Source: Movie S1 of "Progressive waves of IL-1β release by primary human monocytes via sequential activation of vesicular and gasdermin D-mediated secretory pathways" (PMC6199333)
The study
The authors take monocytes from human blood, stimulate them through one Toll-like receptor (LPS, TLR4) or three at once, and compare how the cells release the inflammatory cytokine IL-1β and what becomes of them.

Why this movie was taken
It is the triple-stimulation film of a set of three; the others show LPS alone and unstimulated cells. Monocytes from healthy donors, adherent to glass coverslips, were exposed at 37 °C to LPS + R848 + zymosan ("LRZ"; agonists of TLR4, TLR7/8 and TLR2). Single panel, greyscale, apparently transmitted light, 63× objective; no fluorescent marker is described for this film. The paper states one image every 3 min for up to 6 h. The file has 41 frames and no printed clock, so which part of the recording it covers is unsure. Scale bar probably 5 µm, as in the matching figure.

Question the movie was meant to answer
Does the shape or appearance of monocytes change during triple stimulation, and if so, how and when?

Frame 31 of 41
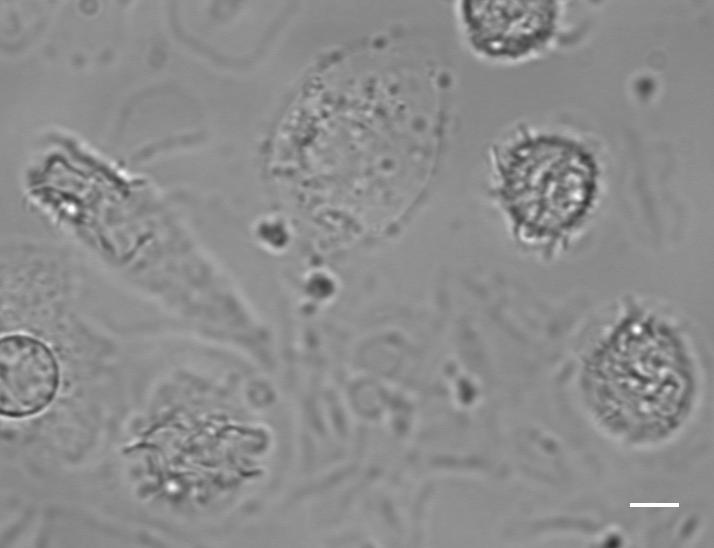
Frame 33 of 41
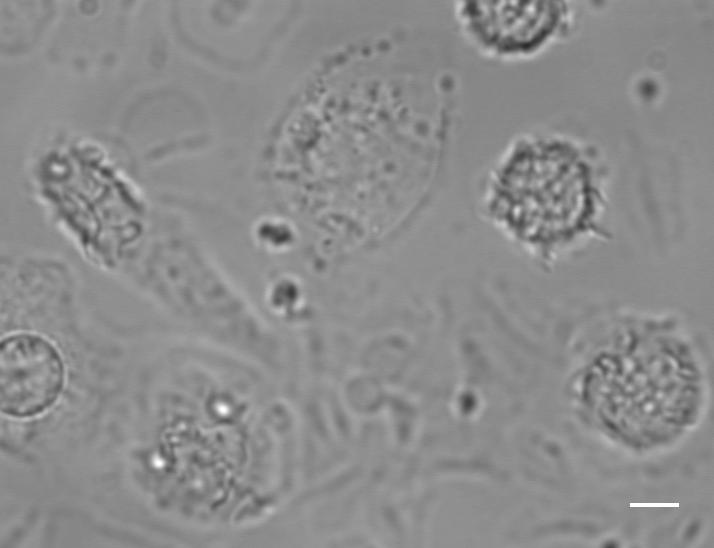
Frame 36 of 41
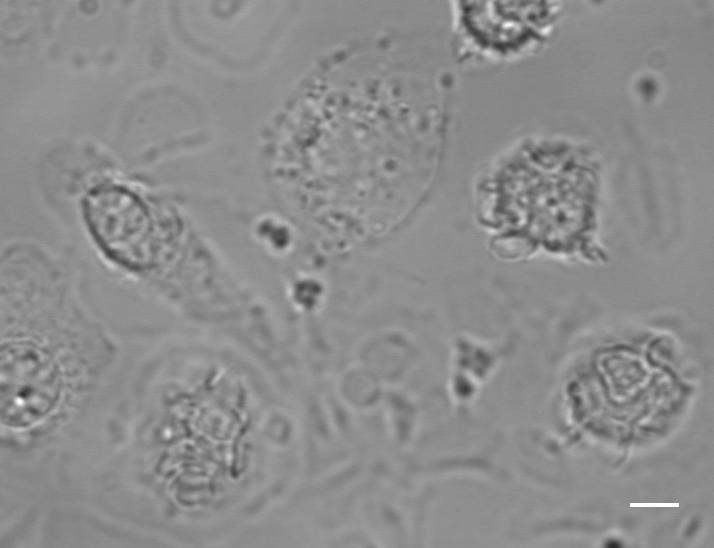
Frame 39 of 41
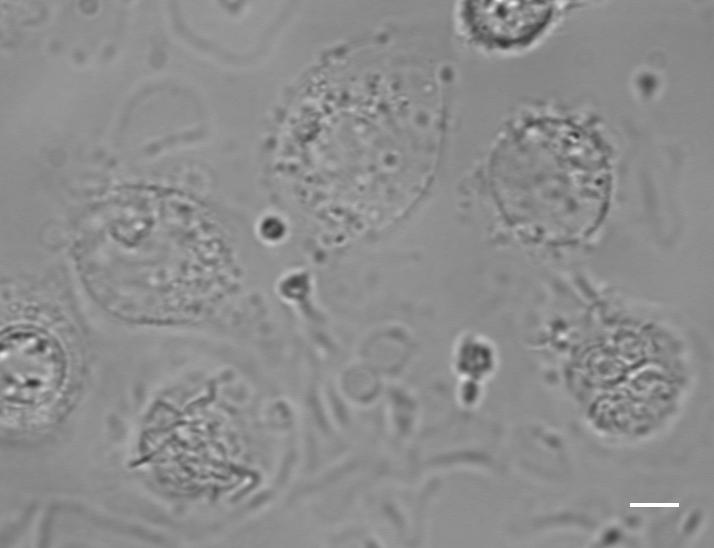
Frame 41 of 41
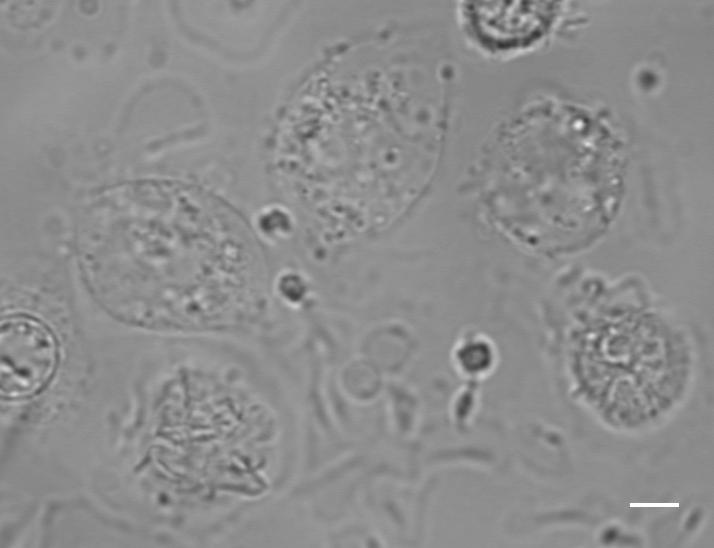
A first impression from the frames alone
Three cells change state close together after about 25 frames without a new ghost. Seen: clumping in the left-edge nucleus at frame 34, loss of ruffles in the left cell at 35-36, opening of the left cell at 37, retraction of the left-edge sheet and loss of the upper-right cell's dense outline at 38. The lower-left cell, close to the first two, still ruffles at 41. Inference: a shared stimulus clock, a signal from a dying cell (ATP, potassium, released contents) or chance. Sparing of a near neighbour argues against simple spread by distance. Three events cannot decide it.

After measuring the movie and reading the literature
Two dying immune cells coincide, probably by chance
In a film of human monocytes given a strong triple stimulus, two of the five cells still ruffling swell into pale ghosts 3 minutes apart while nearer neighbours survive; with so few deaths the coincidence is about what chance gives, and the supposed third cell had already been altered for about an hour.

The test that would show whether these deaths are linked, many timed deaths with and without blocking a released signal, cannot be run on this film. The test that can be run, chance timing, does not support a link.

Seven cells are followed from 3 h to 5 h of triple stimulation, one frame every 3 min. Three become swollen ghosts, at about frames 7, 37 and 38; three still ruffle at the end; one, clipped by the left edge, is altered early.

At frame 36 the left cell gathers into a dense oval, and at 37 it opens into a pale swelling. The upper-right cell is dense at 37, lacy with granules outside at 38, and a smooth ghost from 39; its texture halves, below anything in frames 2-36. The left cell's averaged texture drop is no larger than a fluctuation in a survivor, so that event rests on shape and a one-frame fall. Survivors also soften slightly near 38 but keep ruffling. No brightness jump is seen.

The claimed third event is different. The left-edge cell shows a sharp round nucleus by about frames 10-14 and keeps it to 33. At 34 the rim fades and the interior mottles, but dark spots had appeared earlier, and no swollen ghost forms by 41.

With three random openings, some pair falls within one frame 21% of the time, 27% if risk rises; for the two openings after frame 8, 9%. The long quiet interval is less usual (P about 0.04) but was picked after the fact. The dying pair is 47 µm apart, six of ten possible pairs are closer, and near neighbours at 19, 20 and 24 µm survive. The LPS-then-R848/zymosan film has touching cells opening 4-5 frames apart, again within chance. The LPS film has two separated apoptotic onsets, and the unstimulated film no new swollen ghost in nine sampled frames.

Independent death under a shared stimulus is the best reading (about 80%). A signal from dying cells is neither supported nor excluded, since surviving neighbours may be less sensitive. Pyroptosis itself is inferred here, without dye.

The paper already describes this swelling death, and Fig. 3a appears by eye to show the upper-right cell at frames 38 and 41. The passages read give no timing between cells. The nearest opened papers describe late nuclear rounding (PMC6294780) and loss of movement at permeabilisation (PMC5682879). Nothing beyond a chance-level coincidence is left as new.

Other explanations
1. Diffusible or contact signal from a dying cell (ATP, K+, contents, vesicles), untested. For: the edge nucleus changes 9 min before the adjacent left cell opens; in S4 two touching cells open 4-5 frames apart. Against: 3 of 3 near neighbours survive; the opening at frame 7 was followed by about 29 frames without another. Fast diffusion over 47 µm and unequal sensitivity mean sparing does not exclude it. About 10%.

2. Common external disturbance at about 36-38. For: slight late softening in survivors. Against: no brightness or focus jump, survivors keep ruffling. About 3%.

3. Sharp stimulus clock. For: simultaneous stimulation, two late openings also in S4. Against: one opening at about 3 h 18; 3 of 7 cells still ruffle at 5 h; many PI-negative cells at 6 h in Fig. 3e. As a gradual rise in risk it belongs to the best explanation; as a sharp clock, about 5%.

4. Imaging artefact for the two openings. Against: persistent shape change with local controls. About 1%.

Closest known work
Nearest opened: PMC6294780 (passages). Single-cell pyroptosis in mouse macrophages; nuclear rounding and condensation are late events around dye entry and rupture. Same: round, then condensed nucleus, and lysis. Differs: toxin triggers, mouse cells, dyes. What is left here is only the timing coincidence of two cells, which is not above chance.

PMC5682879 (opened, passages): permeability coincides with loss of movement, including ruffling, and with swelling. Same: ruffles stop as the cell opens. Differs: mouse macrophages, RodTox, dyes.

PMC7210277 (opened, passages): M. tuberculosis in human monocytes and macrophages; a neighbour takes up bacteria trapped in a dead cell and then dies by pyroptosis. Same: neighbour-to-neighbour death is known. Differs: it needs engulfed bacteria; no engulfment was seen here.

Not opened: PMC12916272 (listing), commentary on vesicle transfer of gasdermin pores; PMC9987993 (abstract), sensing of dying neighbours; PMC13440254 (abstract), ferroptosis spreading.

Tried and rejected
- Frame-difference motion as a death marker: falls to about 2 in the established top ghost, but unusable for the clipped left-edge cell.
- Whole-field phase correlation for drift: locked onto zero shift or the fixed scale bar; replaced by patch matching.
- Circle fit to the edge nucleus: poor at 16-17, 27-28 and 39; not relied on there.
- Three-frame texture ratio: finds the upper-right death but does not separate the left cell from a lower-right fluctuation.
- Pooling smallest gaps of S1 and S4: P 0.23-0.34 for a sum of five frames or fewer, 0.30-0.43 for six or fewer; no support for clustering.
- One run returned no output and was redone.

